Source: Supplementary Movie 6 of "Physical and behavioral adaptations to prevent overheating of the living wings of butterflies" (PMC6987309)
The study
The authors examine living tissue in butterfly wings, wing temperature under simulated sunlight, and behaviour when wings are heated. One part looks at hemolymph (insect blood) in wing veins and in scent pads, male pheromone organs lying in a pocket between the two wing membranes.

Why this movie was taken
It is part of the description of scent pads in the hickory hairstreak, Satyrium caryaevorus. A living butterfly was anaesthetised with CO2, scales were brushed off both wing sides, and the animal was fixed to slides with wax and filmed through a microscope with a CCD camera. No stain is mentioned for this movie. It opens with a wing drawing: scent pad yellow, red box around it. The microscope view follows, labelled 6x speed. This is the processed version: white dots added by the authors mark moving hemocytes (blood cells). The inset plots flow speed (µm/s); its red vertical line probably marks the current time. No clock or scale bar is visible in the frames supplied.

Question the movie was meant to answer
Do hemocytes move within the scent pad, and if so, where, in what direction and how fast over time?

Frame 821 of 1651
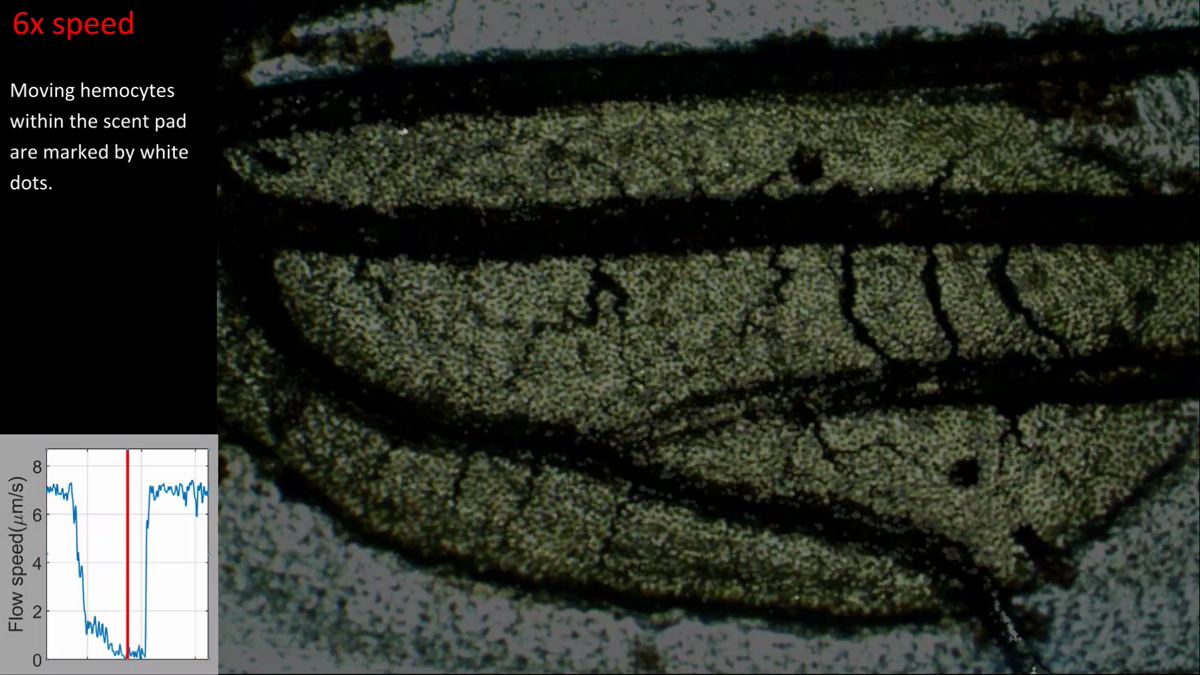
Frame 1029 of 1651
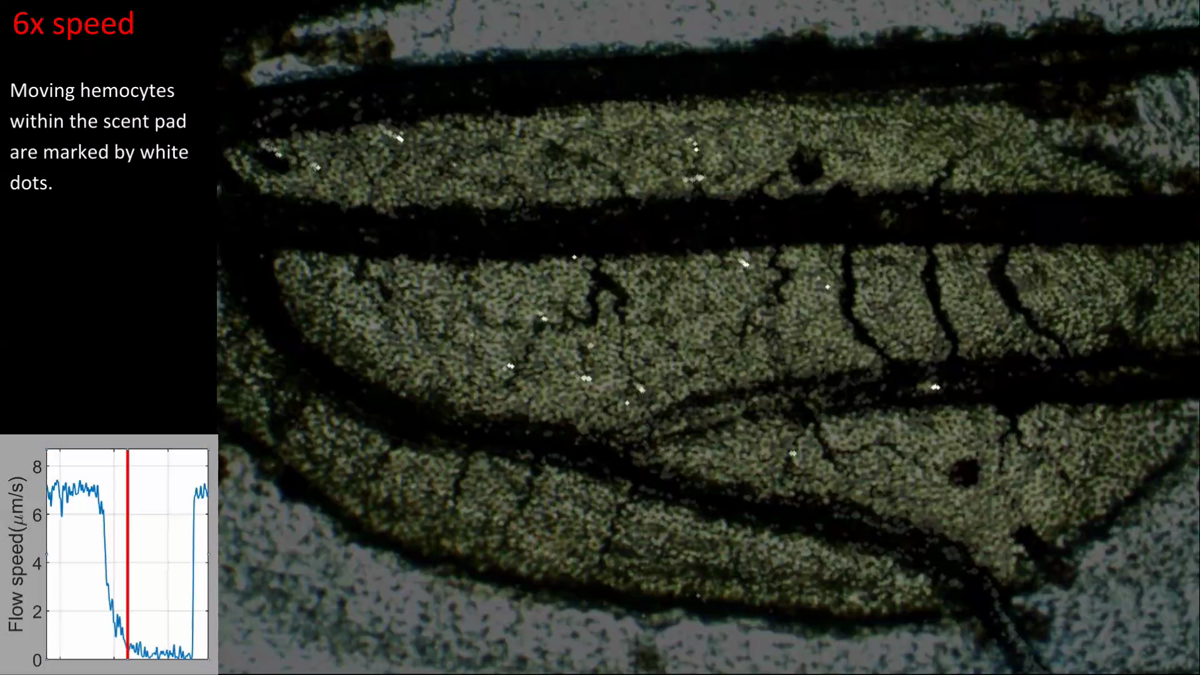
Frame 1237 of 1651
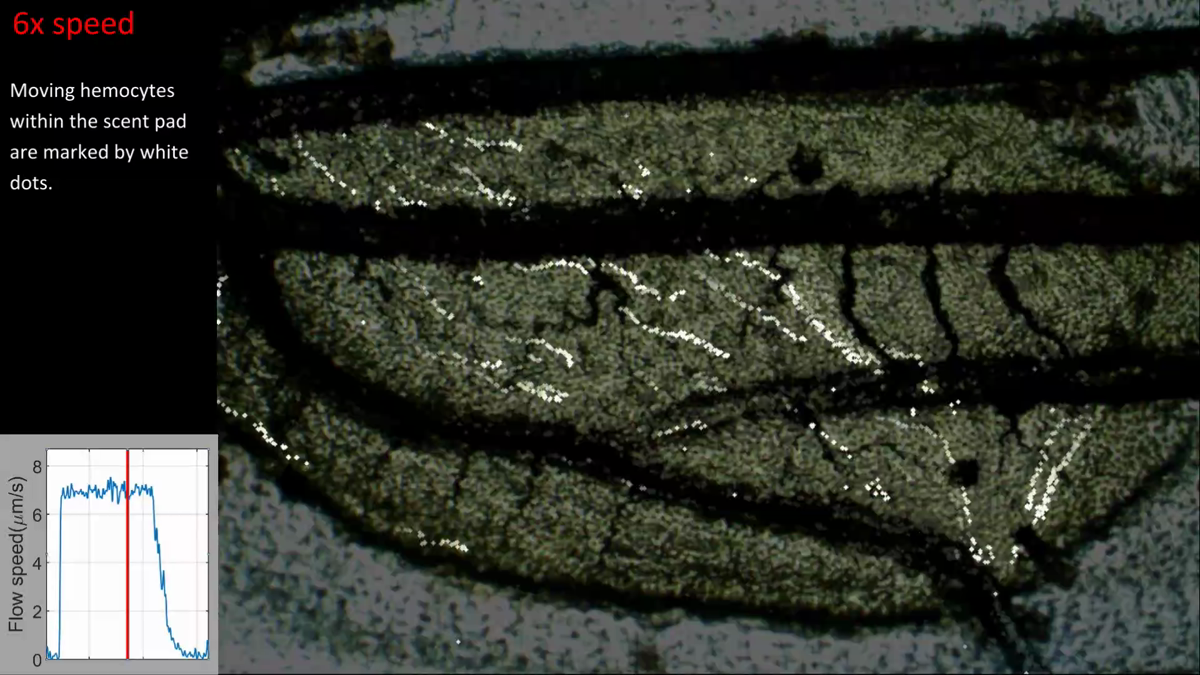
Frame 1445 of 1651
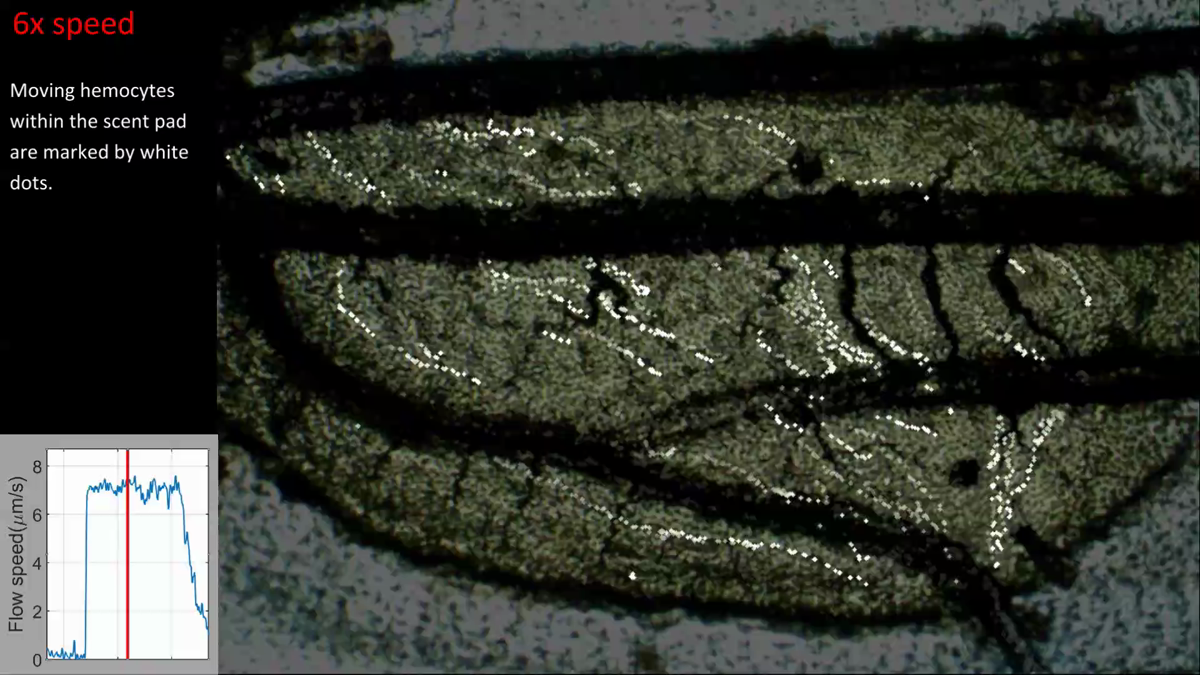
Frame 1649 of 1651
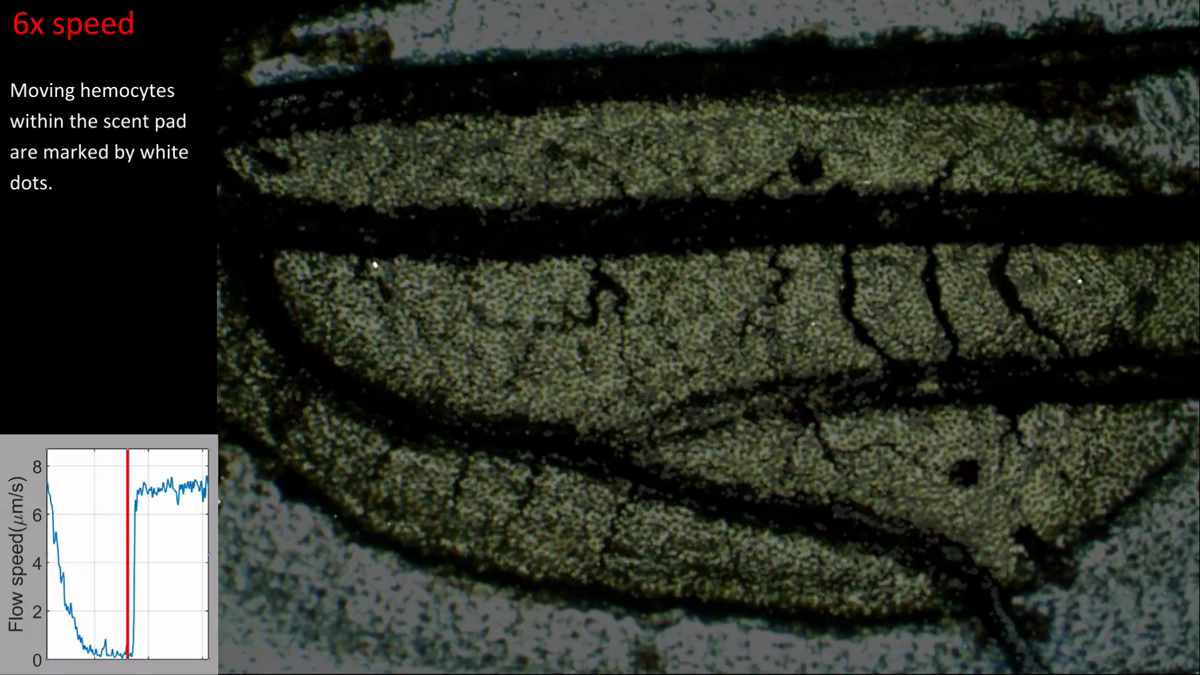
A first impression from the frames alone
The outlet vein carries moving marks while the pad itself is stalled, both late in the fall and just before restart. Frames: at 1131, with the pad empty and the time marker at the rising edge, a few marks lie in or beside the leaving vein. At 1554 and 1601, with pad speed about 2 and then near zero, marks string out along this vein. The earlier notes record outward progress there at 1588-1597. Inference: a downstream suction pump, such as the wing heart described in Parrhasius m-album, would move vein fluid before the pad and could keep drawing from other sources after it. Alternatively, this vein drains other tissue, or has low resistance and relaxes last. If outlet flow truly leads the pad, this would be the movie's best clue that perfusion is pulled rather than pushed.

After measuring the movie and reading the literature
Late outlet marks look like pad draining
Blood-cell marks do run down the vein leaving a butterfly's scent organ once, in three stalls, when the organ looks still; they are probably its last cells draining, and the unprocessed film gave no sign in three restarts that the outlet starts first.

The scent pad of this hairstreak fills and stalls about once a minute. The first reader saw marks in the vein draining it while the pad looked still, and suggested that the outlet might lead, a sign of suction. That timing is not supported: in the aligned unprocessed movie the outlet's brightness change comes first in 0 of 3 restarts. The cause, pull or push, could not be tested.

The marks exist. Bursts of outlet dots occur in all three falls, but in most the pad is still moving at 1.8-5.0 µm/s; only one burst, frames 1588-1597, meets a nearly stalled pad, 1 of 3 falls. It has 14 dots against at most 7 in random stalled windows.

This one burst probably has an ordinary source. A single file of marks slides through the pad's exit sector from frame 1555, reaches the vein mouth at 1576, is lost in the dark vein, and reappears further down at 1588, stepping faster. I read this as the last pad cells draining. Continuity across the gap is inferred, and fluid from other tissue is not excluded.

The dots mislead about flow. The authors draw pad fluid leaving by this corner, yet at full flow the outlet has 0.145 dots per kept frame, against 1.03 as flow decays. Cells too fast to link would explain that, but no dots at all appeared at pad speeds of 1.5-0.5, which a simple speed limit does not predict.

At restart, outlet marks precede pad marks by 12 frames once, by one kept frame once, and not at all once. The early marks at 1123-1129 are not explained by drainage: no exit-sector dots accompany them. They coincide with no more raw change than chance, whereas pad marks do, but there are only seven. False detection is about even odds. The raw brightness change, seen across pad and veins in three cycles, lags plotted speed by 9 frames in the outlet and 3-6 elsewhere. It may be slight tissue displacement, so it argues against a lead without measuring flow.

The paper already proposes the mechanism. Fig. 2d draws a wing heart at this outlet, and the text says that it appears to draw hemolymph through the pad, with low resistance in veins and high in the pad. The related species shows a clear beat; here none was found, but the pump lies at the view's edge. Wing hearts that pull, and faster return flow, are in print for other insects.

What remains is one near-stall burst, probably drainage, and one undecided early event, in one animal. Film that includes the pump could decide.

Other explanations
A. Downstream pump restarts first (about 8%). For: 1123-1129 marks lead the pad by 12 frames with no pad-exit dots; a wing heart is drawn at this outlet. Against: lead in 1 of 3 restarts; raw brightness first in 0 of 3; no raw support at those dots (n=7, weak). Even if true, a low-resistance vein could start first under push.
B. 1123-1129 are false detections (about 50% for that event). For: rank 0.47; two dots at a recurrently flagged spot. Against: the in-vein dots (998,614), (1003,620), (1008,627), (1010,639) run in order outward.
C. Outlet draws from other tissue after the pad stops (about 15%). For: the pad is near zero at 1588-1597, and marks are absent for 12 frames between pad mouth and outlet. Against: the preceding path comes out of the pad.
D. Camera or vein movement (about 2%): displacement is about 0.02-0.1 px, the run about 70 px.

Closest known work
PMC6987309 (source, opened in passages) is nearest: same vein, pump and resistance argument. Left over: only the outlet-versus-pad timing, which came out negative or undecided here. 
PMC10036482 (grasshopper wings, opened in passages): thoracic wing hearts pull hemolymph from the wing; quotes mosquito return flow about 4.5 times faster than entry; no pad stall cycle. 
PMC8444497 (Lepidoptera, tidal flow and Murray's law): seen in search only, not opened.

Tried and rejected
Raw kymograph of the outlet: no cell streaks, keyframe flicker dominates; a null without weight. 
Pump-beat spectrum at the outlet: no peak, though the method finds the Movie 5 beat; pump at frame edge, so absence is not shown. 
1x section as a test of the fast-cell idea: 7 outlet dots in 133 kept frames, 0.44 per real second against 0.20 at 6x. Both are low; sampling differs and counts are small, so it does not decide. 
Inset edge timing by linear fit failed (residuals 10-19 px); speed read beside the red line is blurred by a few pixels. 
6x correlogram speeds locked onto dot spacing and were discarded. 
My first draft called late-fall marks 3 of 3 falls; after checking pad speed this is 1 of 3 for a near-stalled pad. 
Side lead, unsettled: 1x marks step about 1.8-2.7 px/frame over 6 frames; with the Fig. 2d scale read by eye (about 2 µm/px) and an assumed 25 frames/s this is roughly 90 µm/s or more against the plotted 7. 
Only every third frame was available.

